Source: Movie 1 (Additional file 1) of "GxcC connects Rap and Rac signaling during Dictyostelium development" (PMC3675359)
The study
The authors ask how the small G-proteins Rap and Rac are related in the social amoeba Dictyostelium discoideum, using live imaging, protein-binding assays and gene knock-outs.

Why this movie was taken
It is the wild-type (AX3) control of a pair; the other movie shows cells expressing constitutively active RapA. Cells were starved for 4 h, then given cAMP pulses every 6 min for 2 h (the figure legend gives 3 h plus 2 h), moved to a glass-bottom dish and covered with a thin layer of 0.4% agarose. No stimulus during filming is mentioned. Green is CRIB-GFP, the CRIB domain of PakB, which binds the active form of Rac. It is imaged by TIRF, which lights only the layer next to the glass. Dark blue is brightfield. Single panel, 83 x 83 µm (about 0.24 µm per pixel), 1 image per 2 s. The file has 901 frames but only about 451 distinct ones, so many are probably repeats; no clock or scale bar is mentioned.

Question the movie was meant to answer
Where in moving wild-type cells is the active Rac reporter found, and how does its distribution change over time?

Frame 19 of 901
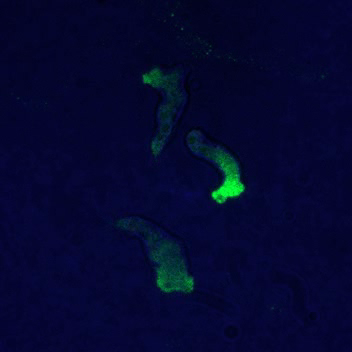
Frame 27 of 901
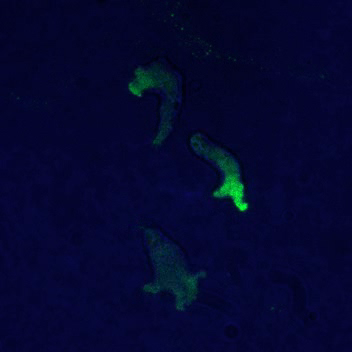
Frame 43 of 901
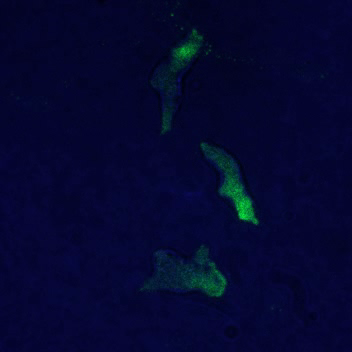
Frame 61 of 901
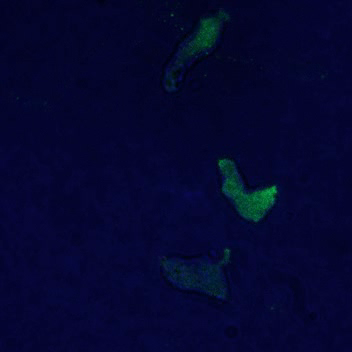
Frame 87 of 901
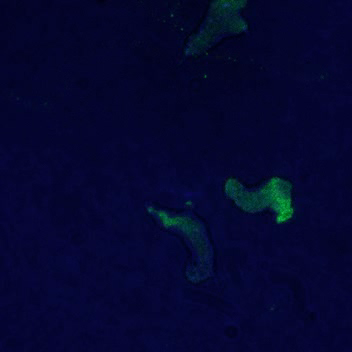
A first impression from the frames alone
New fronts often first appear as isolated reporter spots that later join the body. Seen: small separate labelled spots appear outside the visible footprint. Many become connected within seconds and grow into lobes or fingers; others vanish. Some are already brighter than the body soon after contact, such as the disc at frame 109. Inference: projections probably start above the TIRF layer and touch down tip first. If so, Rac may already be active before substrate contact, and contact may select which projections survive. An alternative is that touchdown itself triggers Rac locally. The frames cannot separate these, but this matters because the order of Rac activation and extension inferred from TIRF could be wrong.

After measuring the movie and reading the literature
Some new cell fronts touch down tip first
In crawling Dictyostelium cells viewed only where they touch the glass, some new projections first show up as a separate glowing spot, apparently because the tip reaches the glass before the neck; of 21 clear, hand-picked cases 16 then joined the cell's footprint and 5 disappeared.

TIRF shows only the part of a crawling Dictyostelium cell that lies against the glass. The first reader saw bright spots appear beside this footprint and then join it. The spots are real, but three checks limit the claim. The Rac question cannot be tested, because there is no volume marker. A general test for a projection present before each spot was inconclusive (p=0.08). And isolated spots were only 8.5-12.9% of newly covered patches, so 'often' is too strong.

From about 30 hand-picked events, 21 were new and clearly separate: the valley to the footprint was below 40% of the spot's peak. Sixteen joined the footprint and five vanished. Frames 37, 85, 313 and 369 are good examples; 369 became a broad front within 4 s. This is a selected set, about 13 of the 21 from one cell. In unselected, partly contaminated automatic lists, fewer than half joined. Frame 109 is not an example, having been a connected bud at 107.

The best reading is that tips land before their necks. Brightfield shows a stalk or outline bridging the dark gap in about 5 of 21 events, and in 873 outside the set. A projection is visible before its spot in only two, 83 and 39. In most others nothing shows one frame earlier, so either the projection formed and landed within 2 s or compression hides it. For those the neck is inferred.

For Rac, the movie decides little. Spots start at nearly twice the body median, but only 8 of 23 outshine the bright end of their own footprint. The brightest pixels rise over 4 s in merging spots (p=0.035), but fixed pixels show no significant rise at 2 s (p=0.36), and ordinary attached extensions also brighten. Neither Rac before contact nor Rac triggered by contact is shown. Survivors did not start brighter than losers (p=0.76), with too few losers to conclude.

About four similar events occur in the RapA-G12V movie; rates cannot be compared.

The source paper describes one broad, stable Rac patch and shows stills 72 s apart. That pseudopods extend, then contact and expand or fail is known (PMC3212573), and active Rac can mark structures off the glass (PMC5154761), though that paper has pseudopods starting near the substratum. What remains is a caution: a reporter's first appearance in TIRF may be a landing rather than an activation.

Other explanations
(1) Shed fragments: about 4%; the gap is dark, but 16 of 21 rejoin and some have visible necks; the 5 that vanish are less constrained (a stalk is seen in 83 and 625). (2) Contact-triggered Rac rise contributing: about 15%. For: brightest pixels in merging spots rise 1.98x to 2.59x by +4 s (p=0.035). Against: that window takes in the merging body, and in fixed core pixels there was no significant rise at +2 s (median 1.51 to 1.44, p=0.36); attached extensions also rise, 1.25x to 1.52x. (3) Cytosol or closer membrane entering the TIRF layer with no local Rac enrichment as sufficient for the brightness: about 35%; nothing here excludes it. (4) Threshold or dim-cell fragments, debris, compression: explain many automated detections, not the 21 deep-saddle events. (5) A neighbour's projection: possible for 615, 625, 649 where cells touch; not for 37, 85, 313, 369. (6) Bleb-like fast protrusion under agarose: about 15%, compatible with tip-first landing and with the lack of a projection one frame earlier; untested without a cortex marker. Shares overlap and do not sum to one.

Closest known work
Nearest: PMC3212573 (opened, passages): about 75% of wild-type Dictyostelium pseudopods on a solid support make contact with the substrate, followed by outward expansion; tail-attached and swimming cells still make pseudopods. Same: extend, then contact and expand or fail. Left as new: the TIRF signature, an isolated CRIB-GFP spot ahead of the footprint, in 21 events. My 16 of 21 should not be compared numerically with 75%: spots that appear have already touched. PMC5154761 (opened, passages): light-sheet; PakB-CRIB marks active Rac in macropinocytic cups, some dorsal and off the substratum, so Rac-rich structures do not need glass; but it reports de novo pseudopods starting close to the substratum, in vegetative cells, which counts somewhat against high overhead starts. PMC7425996 (passages): adhesion drives Scar/WAVE phosphorylation, which limits pseudopod lifetime; no touchdown spots in the passages read. PMC3916393 (passages): IRM contact areas; no isolated tips in the passages read. PMC5974884: only an abstract-length record was available. PMC1281841 (RICM): not available, so an older RICM precedent cannot be excluded. PMC3547869, PMC4172474: search hits only.

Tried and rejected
Fixed-threshold satellite counts: dominated by dim-cell fragments. First saddle computation wrong (all ratios 1.00), replaced in a check. Automatic brightfield-before-spot test: inconclusive. Fixed-pixel brightening after contact: none significant (p=0.36). Survival from first brightness: no difference (p=0.76, 6 vanishing). Wild type versus RapA-G12V rate: abandoned. Frame 109 and the right spot at 257 removed as not de novo; first tally of 17 joined, 6 vanished replaced by 16 and 5. Picks 33, 201, 257 left, 545 failed the saddle limit; 555, 719, 873 failed because the peak finder missed the spot.

